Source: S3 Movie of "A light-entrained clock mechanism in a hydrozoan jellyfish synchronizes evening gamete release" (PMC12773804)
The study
The authors work with laboratory-reared jellyfish of Clytia sp. IZ-D, from the Pacific coast of Japan. They change the light-dark cycle, record when eggs and sperm are released, and test how oocytes taken out of the gonad respond to WPRPamide, a synthetic form of the maturation-inducing hormone (MIH) neuropeptide.

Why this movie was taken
It belongs to the dose tests of WPRPamide on isolated oocytes. One oocyte in artificial seawater is filmed after treatment with a high dose, 10⁻⁵ M. In those tests fully grown oocytes were isolated 22 hours after the last spawning; the caption does not give the stage or isolation time for this oocyte. Fully grown oocytes have a large nucleus (germinal vesicle) near the periphery. Single panel, greyscale transmitted light (looks like DIC), no fluorescent marker. The movie covers 60 min; captions give the time since WPRPamide treatment. Experiments were done at about 21°C. Scale bar 50 µm.

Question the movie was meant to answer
What visible changes, if any, does an isolated oocyte show after WPRPamide is added, and when?

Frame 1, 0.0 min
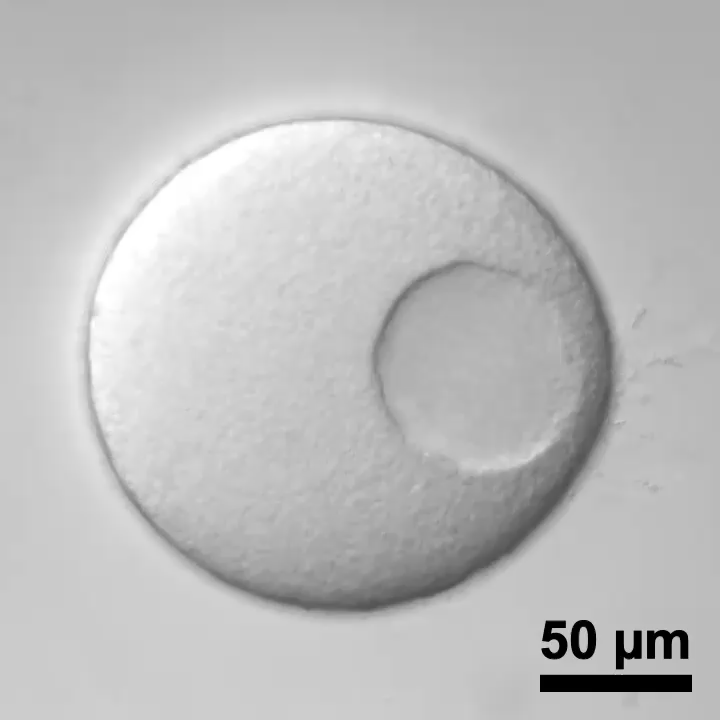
This is a single jellyfish oocyte, still arrested in prophase of meiosis I. Its cytoplasm is packed with fine yolk and organelles, which give the granular texture, while the germinal vesicle, holding the paired chromosomes in clear nucleoplasm, looks smooth. In the related *Clytia hemisphaerica*, light cues make neurosecretory cells of the gonad ectoderm release MIH. The peptide binds a G-protein-coupled receptor on the oocyte, cAMP rises, and PKA signalling leads to Cdk1–cyclin B activation. Cdk1 then drives germinal vesicle breakdown, two meiotic divisions with polar body release, and spawning. Here the gonad is bypassed: WPRPamide reaches the oocyte directly, so any response reflects the oocyte's own competence and speed rather than the timing of MIH secretion.

At time zero the oocyte shows no sign of having resumed meiosis. It is slightly elongated, about 172 µm along the axis through the nucleus and 162 µm across it, and its germinal vesicle, about 70 µm wide, is still bounded by a distinct envelope. The nucleus lies off-centre, separated from the nearest surface by only a thin layer of cytoplasm. That position marks the future animal pole, where polar bodies form in hydrozoans. No nucleolus can be seen in the nucleus; in *C. hemisphaerica*, a size of 160–180 µm, a peripheral nucleus and absent nucleoli together define the fully grown stage (PMC7290932). These features cannot by themselves prove it can respond. The cell surface is smooth, with no polar body.

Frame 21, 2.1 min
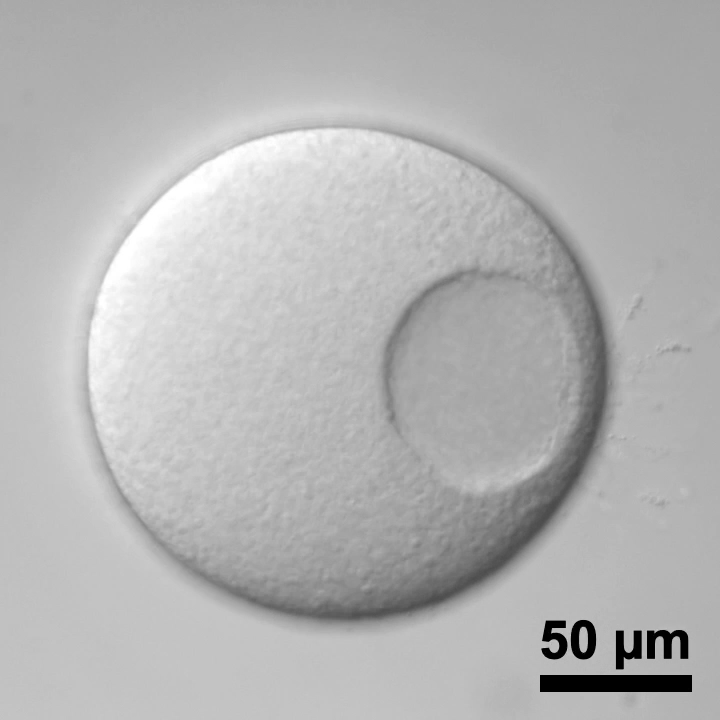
The oocyte is still in prophase arrest by its visible anatomy, so any response to WPRPamide at 2 min is probably still biochemical. In *C. hemisphaerica*, cAMP rises rapidly after MIH binds its receptor, but Cdk1 activation and nuclear breakdown take longer, so an intact nucleus is expected here. The germinal vesicle keeps a continuous boundary against the granular cytoplasm, its nucleoplasm stays clear, and the surface is smooth with no polar body.

The germinal vesicle does change outline gradually, from nearly round to slightly oval, about 62 by 73 µm, with its short axis pointing toward the nearest surface. The layer of cytoplasm between it and that surface has not clearly thinned, so this is not evidence that the nucleus is moving toward the animal pole. The envelope or surrounding cytoskeleton may be yielding early, but the cell has also drifted slightly, and a small roll or focus change could show a different section of the nucleus.

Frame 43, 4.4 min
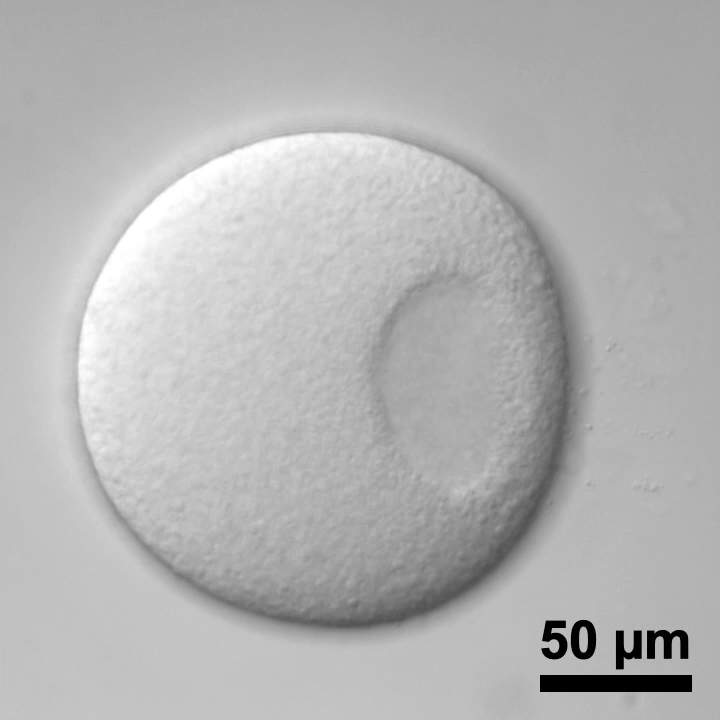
The oocyte has probably begun germinal vesicle breakdown, with the envelope weakening before the nucleus disperses. Between about 2 and 3.6 min the dark border of the nucleus on the side facing the cell interior loses about half its contrast, and its smooth curve becomes angular. The fading is the better evidence: a younger oocyte in another movie of this study keeps a wavy, angular but sharp nuclear border for 60 min without breaking down. A likely cause is Cdk1 activity phosphorylating nuclear pore proteins and lamins, which in the oocytes and cells studied weakens the envelope before it ruptures (PMC7028370). The nucleoplasm remains clear, so nuclear contents and cytoplasm have not mixed on a large scale.

At 4.3–4.4 min the nucleus abruptly narrows to about 43 by 72 µm, and granular cytoplasm beside the animal surface doubles to about 20 µm. At the same time the whole cell shortens along the animal–vegetal axis, from about 171 to 163 µm, and becomes nearly round, widening slightly to about 163 µm. A roll would not narrow the nucleus in one direction only while keeping its length, so the envelope is probably yielding as the cell changes shape. Cortical contraction may contribute. A single optical section cannot give the loss of nuclear volume.

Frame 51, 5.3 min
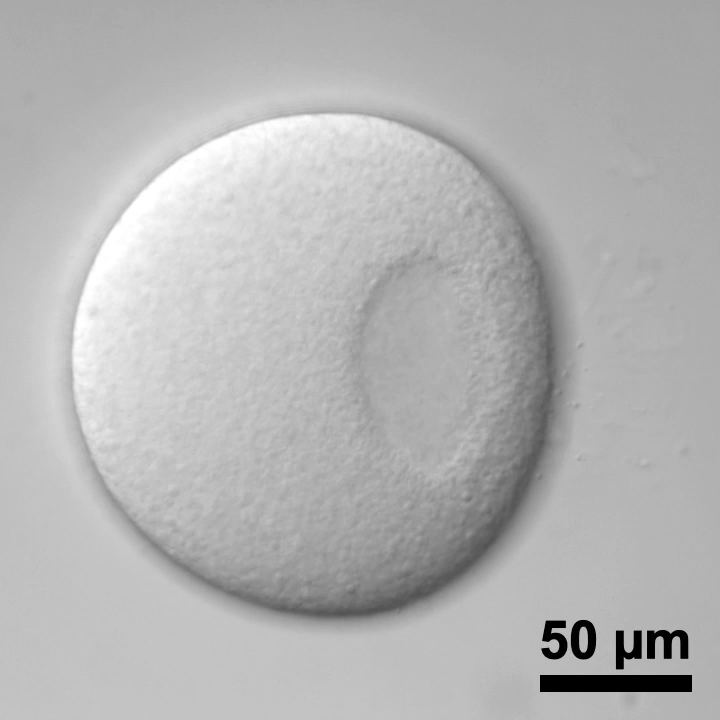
The oocyte is continuing germinal vesicle breakdown while the whole cell flattens, with a weakened envelope yielding to the surrounding cytoplasm and the nuclear contents still largely unmixed. By 5.2 min the nucleus is a narrower lens, about 38 by 73 µm, and its interior-facing border has faded further. On the animal side, granular cytoplasm meets the nucleus along a rough edge and now separates it from the surface by about 26 µm or slightly more, up from 20 µm. Granules are probably pushing into space the envelope once held open, but the smooth nucleoplasm shows no wholesale mixing.

The cell also shortens along the animal–vegetal axis, from about 163 to 159 µm, and lengthens across it to about 166 µm, mostly because the animal surface draws inward. If the oocyte is symmetrical about that axis, its volume has stayed the same within about 1%, so this is a change of shape rather than shrinkage, and a roll would not widen it. Cortical contraction is a likely cause and could help squeeze the nucleus. In starfish oocytes, one of four waves of shape change occurs at entry into meiosis I (PMC5636809); whether the same mechanism acts here is a guess. No polar body is visible.

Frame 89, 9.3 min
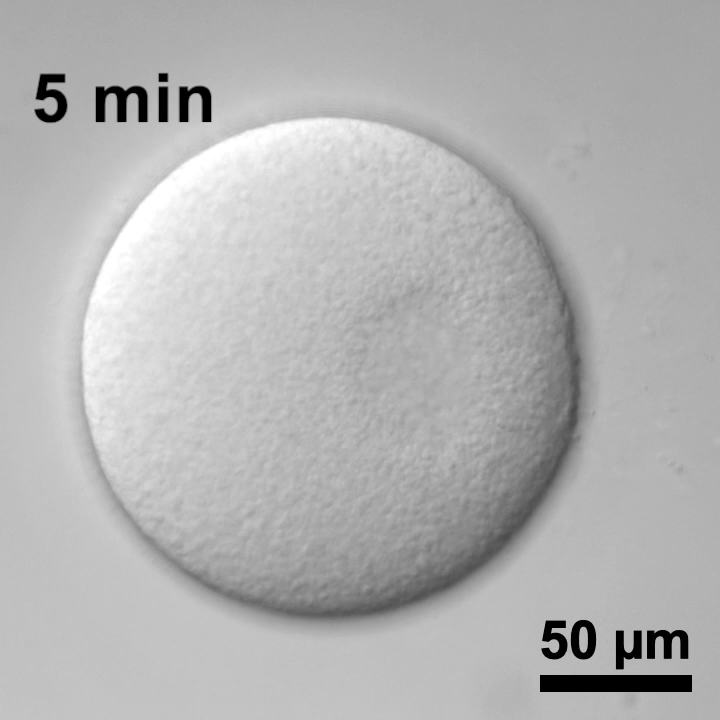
The oocyte is losing the last border of its germinal vesicle while its cell-wide flattening peaks and reverses. The interior-facing border fades progressively, and granular texture closes in on the clear nucleoplasm, so the smooth area seen in section falls by more than a third between 5.2 and 9.2 min. What remains is a borderless yolk-poor patch about 37 by 44 µm, still distinct from its surroundings and lying deep to a broad layer of granular cytoplasm on the animal side. The envelope has probably lost its barrier function, so yolk and organelles enter from the edges while nuclear contents spread out. This gradual dissolution, always in the same place, supports true breakdown. The chromosomes are not visible, but in *C. hemisphaerica* the meiosis I spindle assembles near the animal pole after breakdown.

The animal–vegetal axis reaches its shortest, about 156–157 µm, between 6 and 8 min, when the cell is about 169 µm across, and then returns to a nearly circular outline, about 164 by 165 µm. Computed volume stays constant, so this looks like a transient contraction accompanying nuclear collapse. The timing fits a cortical squeeze on the nucleus, but does not show that it caused the breakdown. No polar body has formed. The on-screen caption reads 5 min throughout the fading, perhaps as a held milestone, so the exact completion time is uncertain.

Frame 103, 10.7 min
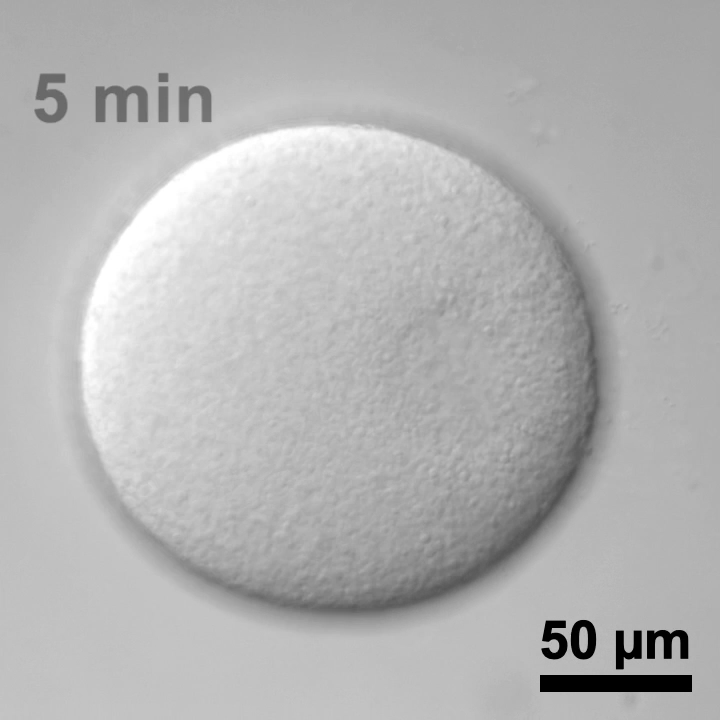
The oocyte is reshaping its surface as the remains of the germinal vesicle disperse. It stretches along the animal–vegetal axis, from about 164 to 170 µm, while narrowing across it from about 165 to 161 µm, mostly because the animal side bulges outward. Opposite changes on the two axes, with a computed volume that stays constant, fit deformation rather than swelling or rolling. A likely cause is relaxation of the contraction seen during nuclear collapse, with the animal cortex yielding. In starfish oocytes, waves of shape change occur at both entry into and exit from each meiotic division, and the largest, at the end of meiosis I, starts when falling Cdk1 activity releases RhoA and myosin II (PMC5636809); whether any such control acts here is unknown.

A smoother patch, now about 29 by 37 µm, persists beneath the animal surface with no continuous border, so mixing is advanced but incomplete. Its centre also comes slightly closer to the animal surface, from about 51 to 46 µm deep, although the surface itself is bulging away. No spindle or polar body is visible. The image updates only in steps here, so the "abrupt" shape changes I described at 4–5 min may be coarsely sampled gradual ones.

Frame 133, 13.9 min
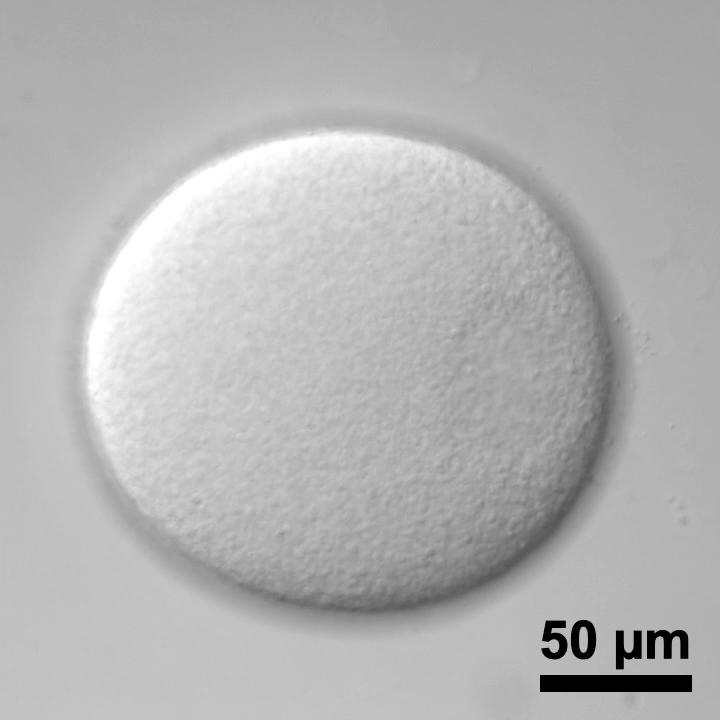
The oocyte is keeping a yolk-poor pool of former nucleoplasm together and bringing it closer to the animal surface. The patch shrinks as granules invade its edges, to about 20 by 35 µm, yet stays smoother than any comparable depth elsewhere in the cell. Its centre moves steadily from about 46 to 35 µm below the animal surface. No border re-forms, which supports irreversible germinal vesicle breakdown. The movement toward the pole is what positioning of chromosomes for a cortical meiosis I spindle would look like; in starfish oocytes a contracting actin network in the nuclear region, anchored to the cortex, draws chromosomes toward the animal pole (PMC5788506). Whether actin or microtubules act here is a guess, and the spindle and chromosomes cannot be seen through the yolky cytoplasm. No polar body has formed.

The cell also stretches slightly along the animal–vegetal axis, from about 170 to 173 µm, while narrowing across it to about 159 µm, consistent with constant volume. Because this shape is held, sustained differences in cortical tension fit better than a passing contraction wave. The animal margin, slightly ragged before, now looks smoother; this could be cortical smoothing, but softer focus would do the same.

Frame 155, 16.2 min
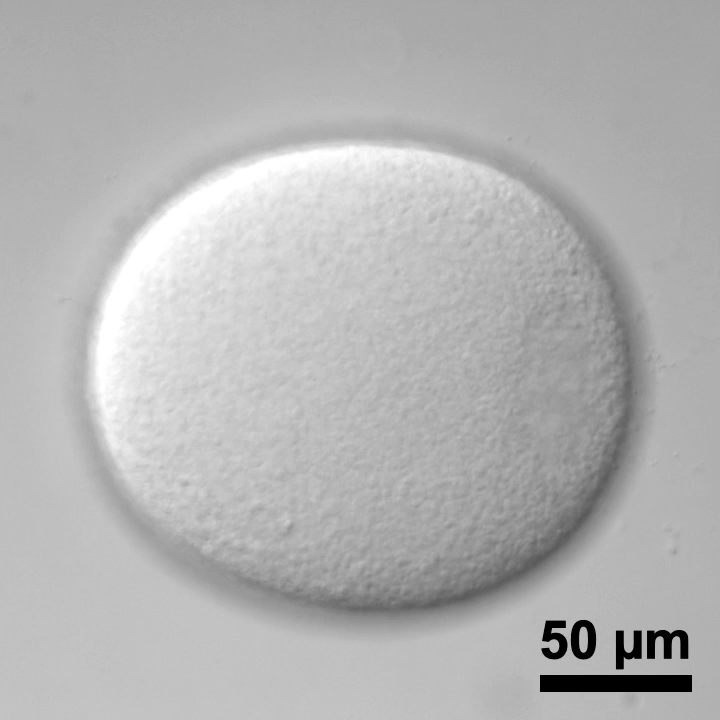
The oocyte is carrying the remnant of its nuclear contents toward the animal cortex, where the meiosis I spindle would be expected. The yolk-poor patch stays distinct and its centre moves from about 35 to 25 µm below the surface, continuing the approach of the previous minutes at about 4 µm per minute by frame time. It ends about 20 by 41 µm, flattened parallel to the cortex. Its edge is granular and irregular, with no continuous envelope, so the germinal vesicle has not re-formed. Only about 10–12 µm of granular cytoplasm now separates the patch from the surface.

A roll could also bring a remnant toward the visible margin, and the cell does drift, but the patch moves progressively over many images while the cell's long axis stays in view and even lengthens. Directed transport, by a contracting actin network or by microtubules, is therefore the better reading, though neither is labelled. In *C. hemisphaerica*, Mos is needed to place the meiotic spindles at the cortex (PMC7290932). No spindle or polar body is visible.

The cell also elongates slightly, from about 173 to 176 µm, and narrows from 159 to 154 µm, so the uneven cortical tension probably persists.

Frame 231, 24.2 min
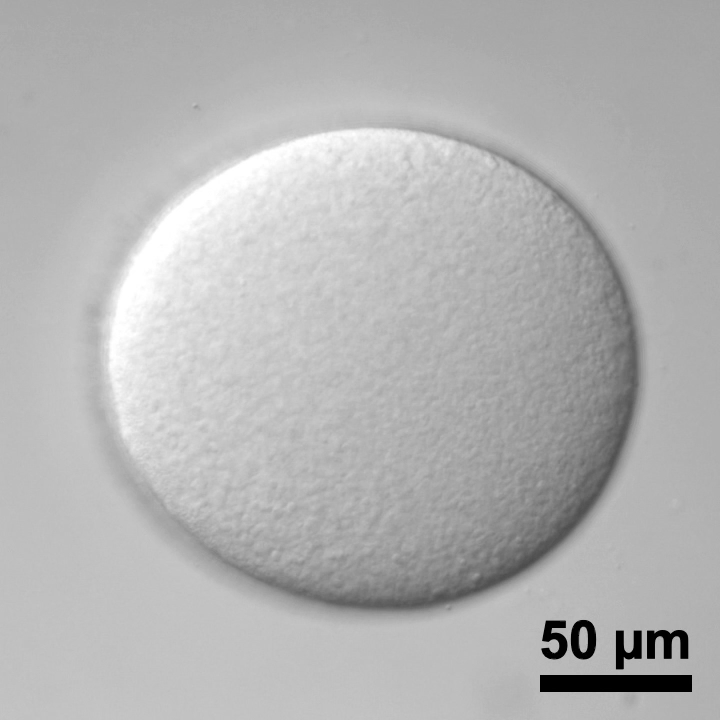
The oocyte brings the last visible pool of nucleoplasm up against its animal cortex and then loses sight of it, so meiosis has probably reached spindle assembly or metaphase I. The yolk-poor patch is still distinct at 17.1–17.8 min, its centre only about 16–17 µm below the surface. By 19.4 min it is a thin strip, about 13 by 34 µm and 13 µm deep, and by about 20 min uniform granular cytoplasm reaches the cortex. The remnant therefore continues toward the cortex as it shrinks. It does not return when the focus sharpens near 23–24 min, which supports real mixing, although a small remainder could lie out of plane or too close to the margin to resolve. In *C. hemisphaerica* the spindle lies close to the animal cortex, but here it cannot be seen. The animal surface shows neither a bulge nor a polar body.

The cell also stops elongating and slowly shortens, from about 176 to 174 µm. Its width rises from about 154 to 158 µm only at the refocus, so easing of uneven cortical tension is only a tentative reading.

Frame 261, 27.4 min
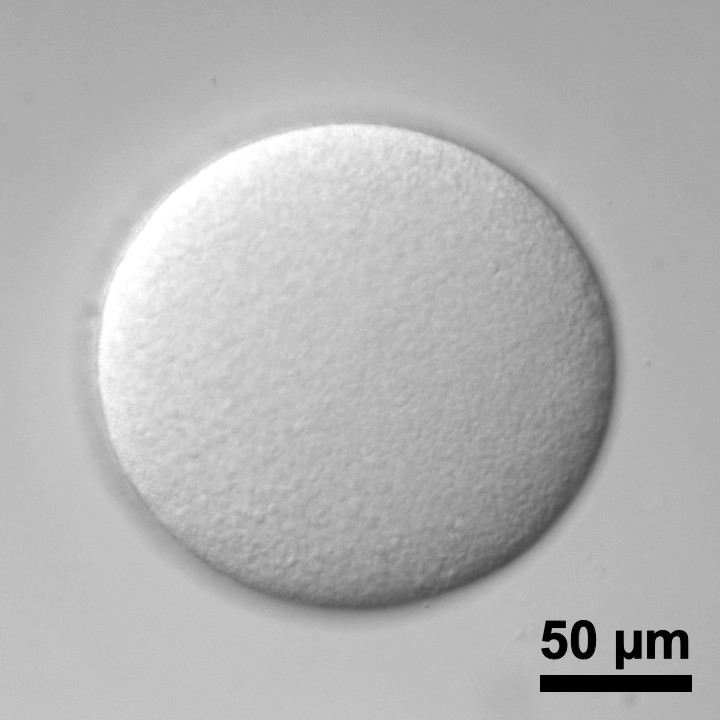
The oocyte is slowly rounding up again while meiosis probably continues out of sight. Its animal–vegetal axis shortens steadily from about 173 to 170 µm, and its width grows from about 157 to 159 µm. These opposite changes fit relaxation at nearly constant volume rather than shrinkage. Because the shortening is gradual and the focus stays fairly steady, it strengthens the tentative reading at 24.2 min that the uneven cortical tension is easing. Actomyosin tension may be becoming more even around the cell, perhaps as Cdk1 activity changes during meiosis I, although a slow roll could also shorten the profile because the cell is drifting.

Granular cytoplasm still reaches the animal cortex and the nucleoplasm patch has not returned, so the nuclear contents remain mixed in this view. The animal surface shows no bulge, indentation or polar body. Anaphase I therefore cannot be inferred; a meiosis I spindle at or before metaphase is the likeliest state, but it is not visible.

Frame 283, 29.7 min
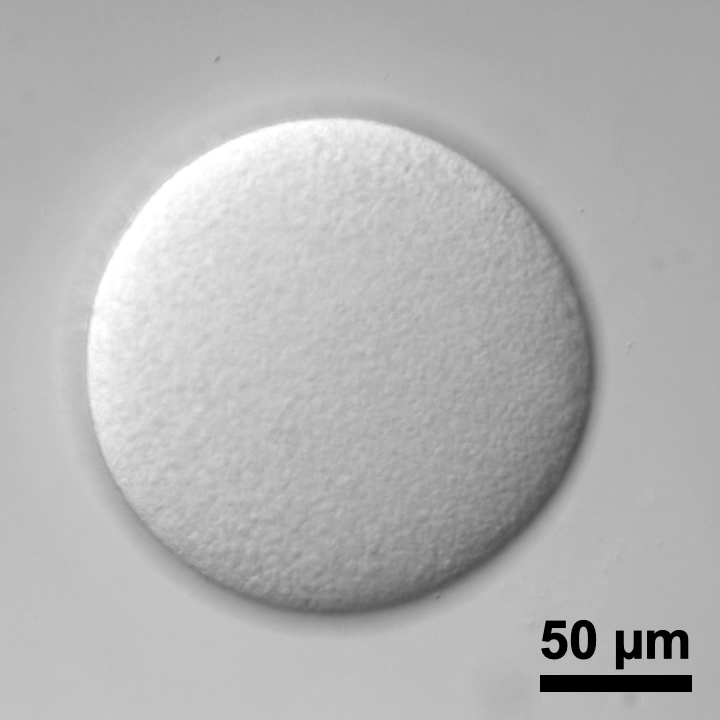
The oocyte is losing most of its remaining elongation, so tension across its cortex is probably becoming more even while meiosis I continues out of sight. Its animal–vegetal axis shortens from about 170 to 166 µm and its width grows from about 160 to 163 µm, changes that again fit relaxation at nearly constant volume. Much of the shift falls in the last half-minute, when the cell and background also move, so a small roll may exaggerate its speed.

A shallow flattening persists on one flank, already faintly present at 27.4 min, so rounding is not quite uniform. Local cortical stiffness could cause it, but it has no bulge or cleft to mark a forming polar body.

Granular cytoplasm remains uniform up to the animal cortex, and no nucleus-like domain re-forms. In other animal oocytes, cortical mechanics often change again before polar body emission, so rounding could precede anaphase I, but shape alone cannot show this.

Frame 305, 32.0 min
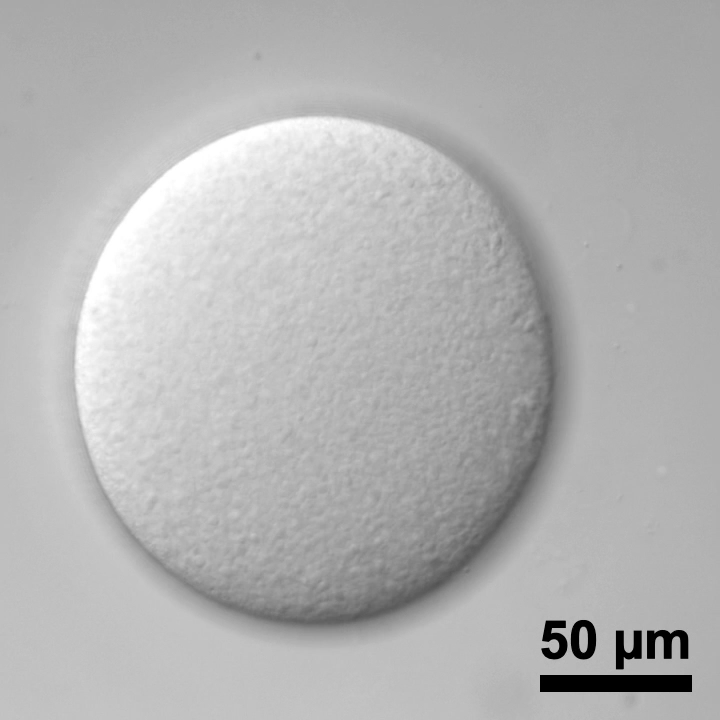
The oocyte has passed through round and is now flattening along its animal–vegetal axis, so its cortex is probably contracting unevenly again as meiosis I continues. That axis shortens in small steps in one direction, from about 166 to 157 µm, while the width grows from about 163 to 166 µm, mostly because one end, probably the animal one, draws inward. Volume need change little. This overshoot corrects my view at 29.7 min that tension was simply evening out, since passive relaxation should stop at a sphere. In starfish oocytes, cortical contraction accompanies falling Cdk1 activity at anaphase I, but here that link is a guess.

The cortex at the indrawn end also becomes slightly uneven, with coarser granule clusters just beneath it by 32 min. They could mark local reorganisation before polar body emission, or a newly exposed section: a speck on or near the cell margin shifts along it, hinting at rotation. No bulge, cleft or polar body is visible.

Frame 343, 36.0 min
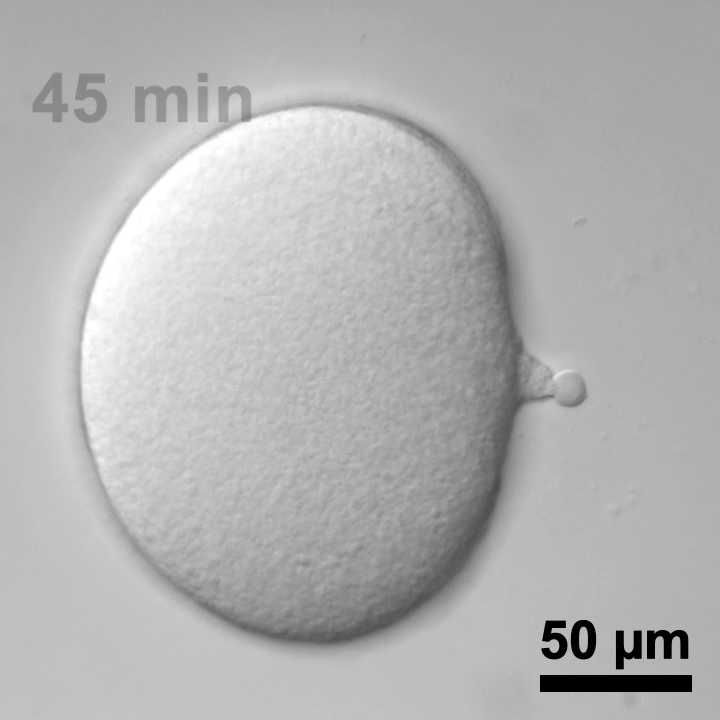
The oocyte is extruding what is probably its first polar body, so it has most likely passed anaphase I and begun a very unequal cytokinesis. The animal surface first rises to a blunt point, a smooth bud emerges within about one more frame, and a neck then narrows behind it. The bud is now a sphere about 11 µm wide on a granular cone, still attached. Its smoothness suggests that yolk is largely excluded while one chromosome set is discarded, though chromosomes cannot be seen. In other oocytes, the cortex over the spindle softens while a RhoA-driven actomyosin ring pinches the neck.

The body also flattens to about 142 by 177 µm, with the animal side sinking inward around the cone. This supports my earlier guess that the flattening was active contraction linked to anaphase, and makes rotation a weaker explanation. The on-screen caption puts emission at about 45 min after WPRPamide, so my frame-based times for the preceding stages may be too early.

